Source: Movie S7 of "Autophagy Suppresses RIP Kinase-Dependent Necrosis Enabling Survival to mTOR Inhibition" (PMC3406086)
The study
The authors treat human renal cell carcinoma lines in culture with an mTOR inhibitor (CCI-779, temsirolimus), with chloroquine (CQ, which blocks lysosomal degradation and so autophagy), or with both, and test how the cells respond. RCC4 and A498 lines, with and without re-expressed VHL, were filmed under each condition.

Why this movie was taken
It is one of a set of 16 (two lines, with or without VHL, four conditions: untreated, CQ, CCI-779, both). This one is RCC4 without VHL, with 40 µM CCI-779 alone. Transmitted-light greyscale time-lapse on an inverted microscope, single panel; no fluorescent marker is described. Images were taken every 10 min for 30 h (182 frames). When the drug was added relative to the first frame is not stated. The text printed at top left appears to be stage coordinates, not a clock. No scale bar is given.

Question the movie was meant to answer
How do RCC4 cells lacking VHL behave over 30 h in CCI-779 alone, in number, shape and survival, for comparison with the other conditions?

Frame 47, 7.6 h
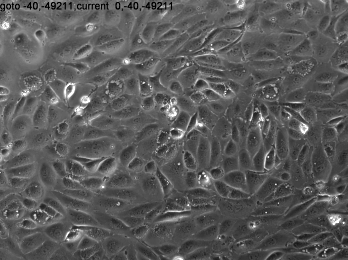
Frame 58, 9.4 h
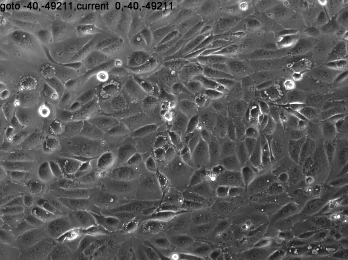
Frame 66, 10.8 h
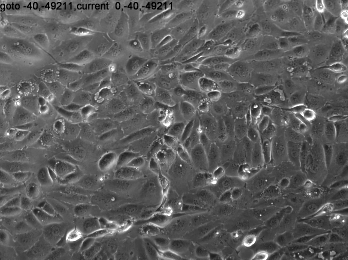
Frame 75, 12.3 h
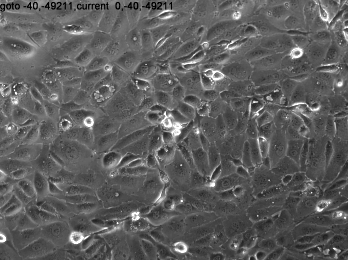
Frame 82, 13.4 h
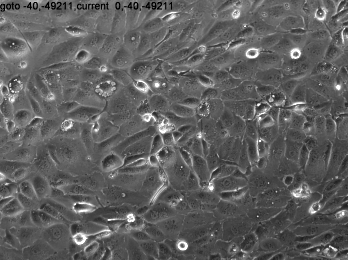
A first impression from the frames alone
A vesicle-laden cell may round up and fail about 16-20 h later, against the notes' view that vesicle loading is harmless. Seen: a small cell with refractile beads around a dark centre is present by about 8-9 h. It keeps nearly the same place in the close-ups through 13.4, 15.4, 17.1, 19.6, 21.4 and 23.0 h, while its beads thin out and its body becomes compact and dark. At 25.7 h a rounding cell with a thin tail lies at almost the same place. It stays round to 29.0 h and is a faint granular patch by 30.0 h. The notes treat these as separate stories and conclude that loading does not predict fate. Inference: if this is one cell, loading may be a slow, delayed route to detachment or death, invisible to a test that looks only for quick lysis. Identity is not secured between 23.0 and 25.4 h, and the final patch could be late flattening.

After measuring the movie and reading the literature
Beaded cell rounds late; cause unproven
One kidney-cancer cell that carried a ring of bright beads for many hours really is the cell that rounds up near the end of the film, but 6 of 10 beaded cells simply lost their beads and stayed attached, and bead-free cells also round for hours, so a link between beads and delayed death is neither shown nor excluded.

The decisive tests are missing. Whether bead loading leads to late death needs a fate rate in matched bead-free cells, which I did not run, and a death or DNA marker and longer filming, which this movie cannot give.

What is seen is narrower. Beads appear around one flat cell at about 6-7 h. A tracker started at frame 60 lands unaided on the cell that rounds late, and every frame from 140 to 155 shows the same dark body between the same neighbours. The reader's identity question is settled for this one cell. It rounds within two frames at about 25.4 h, stays round for about 4.1 h and loses its bright rim in the last three frames. The final flat granular patch with two dark pits could be re-spreading, an unresolved division or lysis.

Of 10 bead-ring cells chosen at frame 60, 6 lose their beads and stay attached, although two of those pass through a bright-rimmed compact phase; this one rounds late; three are unresolved. Two of the three count against a harmless reading. Where beaded cell C lay, a dark body later rounds, with blobs on its rim, and becomes a bright clump by frames 136-140, but I cannot say that it is C. Beaded cell D gives way to a bright clump at the image edge, where a bright body already touched it. Late failure is therefore possible in a few of the 10 and proven in none.

Rounding is not peculiar to beaded cells. Two bead-free cells round for 6-6.6 h and flatten again, and two others hold for 3-5.5 h before becoming two-lobed. A neighbour completes an ordinary-looking division in about 1.3 h. The beaded cell enters rounding in the same way, so I infer a mitosis-like episode as most likely (about 0.55), with delayed death at 0.25 and squeezing out at 0.2. These examples were chosen because they rounded and give no rate. What the beads are is untested.

Similar beaded cells occur in RCC4 with VHL under the same drug; none was evident in the sampled frames of untreated RCC4, treated A498 or the combination. The paper reports population results only, calls the drug alone predominantly cytostatic, and shows LC3 puncta falling under it; its 16 h stills show many rounded cells in this drug without following them. Vacuole loading before death and reflattening after interrupted mitosis are both known kinds of event. What remains new is one well-traced cell and a small tally that neither supports nor excludes the link.

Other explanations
Delayed death of the loaded cell (first reader), about 0.25 for this cell. FOR: same cell; 4 h rounding with a tail; abrupt loss of rim and a granular patch. Also FOR: at beaded cell C's place, where a few beads persist to about frame 118, a dark body appears at 119-122, rounds with small blobs on its rim by 130-133 and is a bright clump by 136-140; whether it is C, a neighbour, or a product of the round cell above it is unresolved. Beaded cell D is replaced by a bright clump at the left edge by frames 94-98, but a bright body was already touching it. Late failure is therefore possible in up to 3 or 4 of 10, certain in none. AGAINST: 6 of 10 clear the beads and stay attached; bead-free cells round as long; few beads remained when the target rounded. 
Squeezing or extrusion, with beads as blebs or retraction beads at the margin, about 0.2. FOR: the beads outline the cell perimeter and the body shrinks between two neighbours. AGAINST: in cell A they become large globules around the cell centre. 
Identity swap at 23.0-25.4 h: excluded by every-frame viewing. 
Focus or splice artefact: unlikely; neighbours stay unchanged across 153-155 and 179-182.

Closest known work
Nearest opened: PMC4329815 (passages): macropinosome-derived phase-lucent vacuoles followed by non-apoptotic death, with viability falling within 2 days of the compound MIPP. Same: vacuole loading hours before death. Differs: marker-defined vacuoles and measured death there; here unlabelled beads, mostly cleared, and no measured death. 
PMC2946930 (passages opened): blocking translation or transcription makes nocodazole-arrested cells lose their round shape and slip out of mitosis. Same: rounding then reflattening. Differs: drugs, cells, DNA and spindle stains. 
PMC3406086 (opened): same movie, population results only. 
PMC7098889 and PMC3559441: search abstracts only. 
Left as new: only the track of one beaded cell to late rounding, and a 10-cell tally with 3 unresolved.

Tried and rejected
My first scoring of cell C as cleared and attached was withdrawn after closer viewing; the tally fell from 7 to 6 of 10. Cell t4 was dropped as a clean bead-free reflattening: it lay beside beaded cell C, elongated and blebbed at frames 101-107, re-rounded, and a second dark body appeared below it as it flattened. Automatic long-round counts (24 frames or more: 11 of 100 tracks here, 3 of 112 untreated S5, 4 of 33 S3, 7 of 120 CQ S6) are not used as a drug effect: long tracks include debris and clumps, untreated S5 has long-round cells too, and the detector depends on contrast. The bead counter was too noisy for a clearance curve. Searches for temsirolimus with prolonged mitosis, tubulin or slippage gave no direct match in the hits shown. One script failed and was rerun.

